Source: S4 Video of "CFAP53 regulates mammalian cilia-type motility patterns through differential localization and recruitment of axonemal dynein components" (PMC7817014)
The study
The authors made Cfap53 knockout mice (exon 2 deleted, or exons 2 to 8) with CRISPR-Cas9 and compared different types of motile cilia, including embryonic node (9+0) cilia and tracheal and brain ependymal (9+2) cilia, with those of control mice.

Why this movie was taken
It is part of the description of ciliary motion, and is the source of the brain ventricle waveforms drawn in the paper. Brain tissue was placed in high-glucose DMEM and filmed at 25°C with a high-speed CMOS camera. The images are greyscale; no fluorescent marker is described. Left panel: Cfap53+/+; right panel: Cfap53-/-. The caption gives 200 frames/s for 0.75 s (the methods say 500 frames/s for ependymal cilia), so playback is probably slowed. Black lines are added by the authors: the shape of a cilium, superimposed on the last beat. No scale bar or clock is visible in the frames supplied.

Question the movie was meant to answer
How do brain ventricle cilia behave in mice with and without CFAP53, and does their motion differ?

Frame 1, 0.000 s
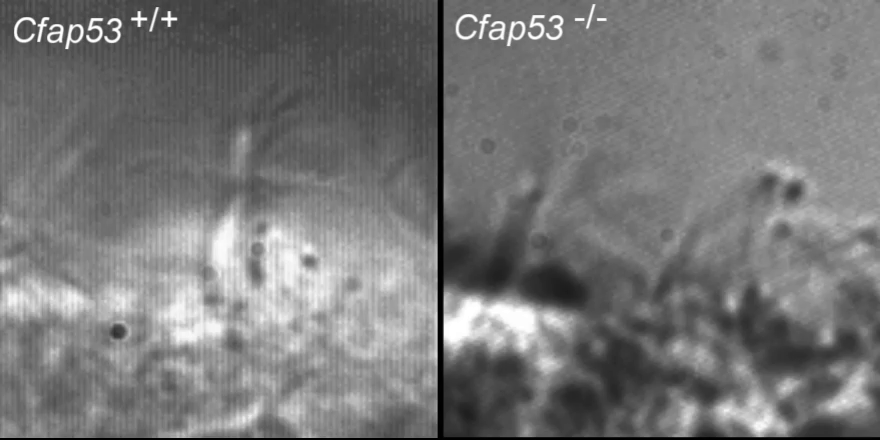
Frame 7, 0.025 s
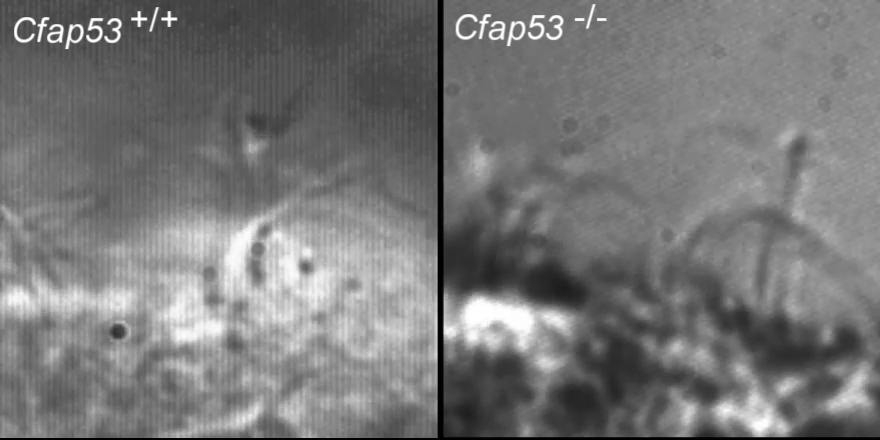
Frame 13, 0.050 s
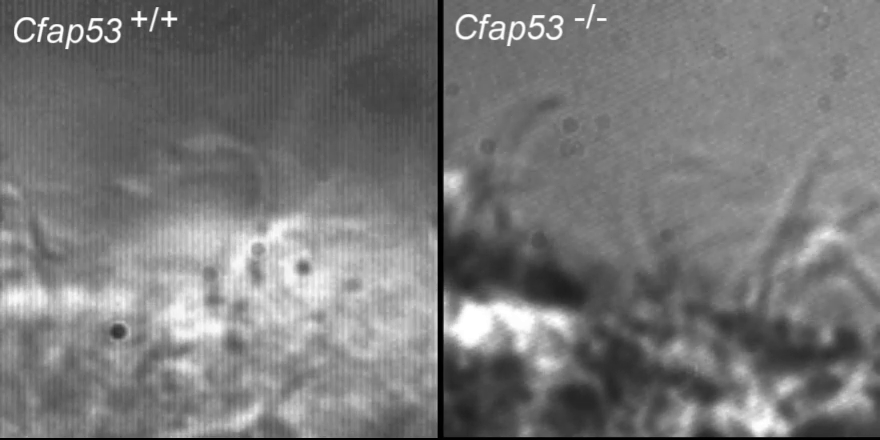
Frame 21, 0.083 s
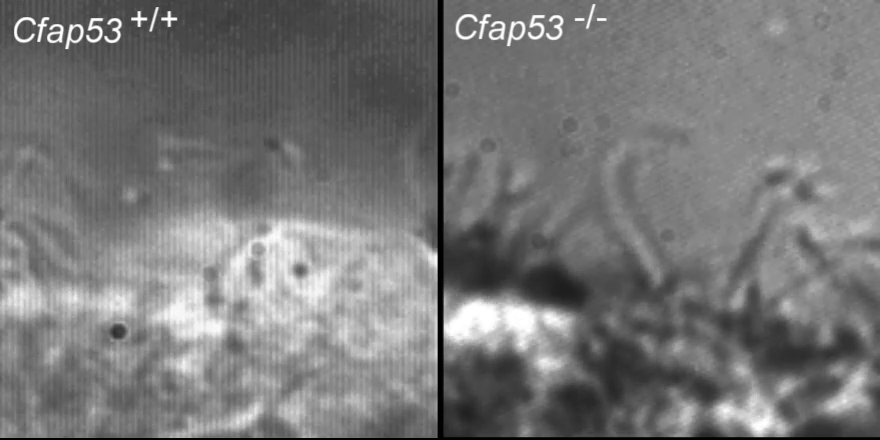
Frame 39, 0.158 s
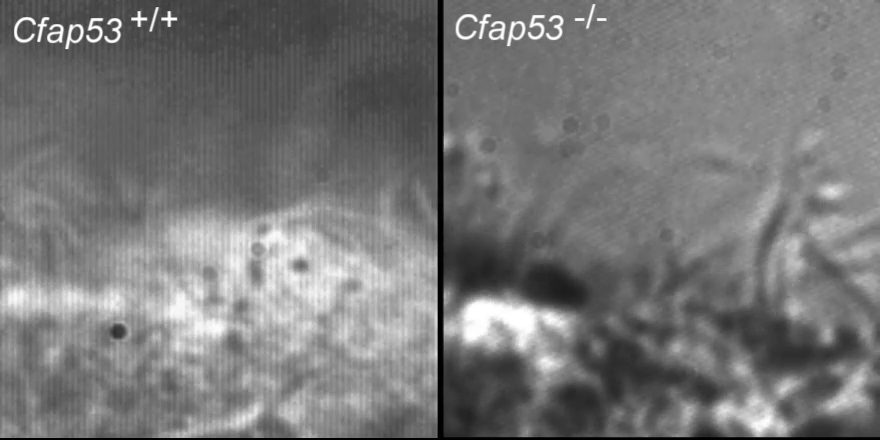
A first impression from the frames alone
If the panels were filmed at 200 and 500 frames/s, the twofold rate difference shrinks and slightly reverses. Seen: knockout right-tuft postures repeat about every 20 file frames, while control tips and the traced control need about 45, a ratio near 2.2. The stated rates, 500 and 200 frames/s, differ 2.5-fold. Inference: if the control was filmed at 500 and the knockout at 200, and both were shown frame for frame, the beats would be about 11 and 10 Hz, leaving the knockout about 10% slower. A slight slowing would be more expected than a doubling after loss of a protein linked to outer-arm docking. The file itself also raises doubt: 0.75 s at 200 frames/s should give about 150 frames, but there are 182, about 1.2 times more, as if a 25-to-30 frames/s conversion had duplicated frames. The background noise texture also seems to differ between panels, which is weak support for different acquisition settings.

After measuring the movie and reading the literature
Video speed labels cannot settle brain-cilia rate
In one knockout brain field the cilia repeat about every 17 real frames and in one control field roughly every 40 to 65, but the paper gives two camera speeds, so this movie cannot show whether the two fields truly beat at different rates.

First, what is missing: no camera metadata and no internal clock exist for either panel, so the proposed pairing (control 500, knockout 200 frames/s) can be neither shown nor refuted. There is also only one field per genotype.

What is seen. Thirty-one of 182 file frames are repeats, at the same places in both panels. Removing them leaves 151 frames, the caption's 0.75 s at 200 frames/s. The surplus is a conversion artefact common to both panels; it neither makes the rate gap nor hints at different cameras. Uneven thinning of one panel from 500 to 200 is also excluded: simulated thinning gives a strong step alternation, the real panels none. Frame-for-frame export from 500 remains possible.

The knockout rhythm is clean, 14 to 19 real frames in 29 of 30 patches, with one tuft nearer 15. The control is irregular: 28 of 36 patches gave a lag, scattered from 36 to 69 with median near 60. The authors' single traced control cilium takes about 40 to 42 frames, the traced knockout cilium about 20. The reader's control figure is near the traced cilium, not the field. Under the mixed-rate idea, traced cilia give about 12 and 10 Hz, but field medians 8.4 and 11.8. The gap shrinks; the reversal rests on one cilium per panel.

Evidence for mixed rates: control-only column stripes, two cameras in Methods, a related study's 500 for ependyma, and a control that at 200 would beat at only 3 to 5 Hz, below published wild-type means. Evidence against: the caption gives one rate, and the one other control brain movie, S9, also captioned 200, is just as slow in frames. In the tracheal movies three of four panels fit the paper's plotted values at 200 but not 500; the fourth, S3 control, fits 200 only at the low edge. That makes the Methods' 500 doubtful for displayed tracheal movies but does not calibrate brain ones.

Judgement (inference): about 60% a shared rate with two differing single fields, 25% mixed as proposed, 7% true acceleration caused by the mutation, 5% the opposite mix. The acceleration would run against the slower tracheal beat in this mutant.

The paper states both rates without reconciling them and plots no brain frequency. What remains is a caution about this movie: its time base is ambiguous, and a rate comparison needs metadata and many cells.

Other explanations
1. Control 500/s and knockout 200/s, frame for frame (reader's idea): about 25%. For: different stripe noise; two camera models in Methods; lab practice of 500/s for ependyma; control becomes 7.7-12.8 Hz and knockout 11.8 Hz, both plausible. Against: no source assigns different rates to the panels; the caption gives one; S9 is equally slow and would probably need relabelling too. The reversal is supported by only 1 traced cilium per panel (about 12 v 10 Hz); field medians give 8.4 v 11.8 Hz, knockout still faster.
2. Both at 500/s, captions wrong (the 20% above): control 8-12 Hz fits; knockout 29 Hz is above the room-temperature means found, though within about 1.5 SD of 22.4 +/- 4.7.
3. Genotype-caused acceleration at one rate: about 7%, separate from the 60%. 1 field v 1; the trachea of the same mutant is slower (Fig 2H).
4. Control 200/s, knockout 500/s: about 5%.
5. Duplicate frames create the ratio: excluded, same in both panels. Uneven thinning of one panel: excluded.
Other: about 3%.

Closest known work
Nearest: PMC7147805 (opened, passages; Rsph4a knockout): HAS-500 camera, 200/s trachea and 500/s ependyma. Same kind of filming; rates differ by tissue, not genotype. Left as new here: only the duplicate-frame count and the unreconciled time base of this one movie.
PMC7817014 (source, opened): both rates stated, no brain beat frequency.
Wild-type rates, all opened as passages: PMC2791093, mouse 11.4 Hz at room temperature; PMC9178357, mouse 22.4 +/- 4.7 Hz at about 24 C, and a study of undersampling rather than mislabelled rate; PMC3555703, rat 27.7 Hz at 30 C, quoting 10.7 Hz for mouse at ambient temperature.
PMC10924229 (opened, passages): Kif6 mutant ependyma slower at D14, not different at D21 (medians 23.1 v 20.8). PMC6737950 (opened, passages): cites Ccdc151 mutant ependymal cilia as largely immotile, with slow stiff patches. PMC8195676 (keyword search): Cfap53 sperm paper, no brain beat found.

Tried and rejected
Lamp ripple as a clock: none seen; injection shows 0.1-0.2% would have been, so the lamp was steady and gives no rate. A weak knockout background bump at 0.245 cycles/frame (7 x median) did not recur in a second static region. Uneven-thinning test: negative, with a positive control. Column stripes: real but could be camera, gain or processing. Whole-panel FFT on the control: dominated by slow drift; lags, patches, kymographs and trace times used instead. In my first draft I counted S10 as support for a slow control; it is a Dnah9 mutant and is now listed separately. S9 and S10 hold only about two beats each, so their periods are rough.

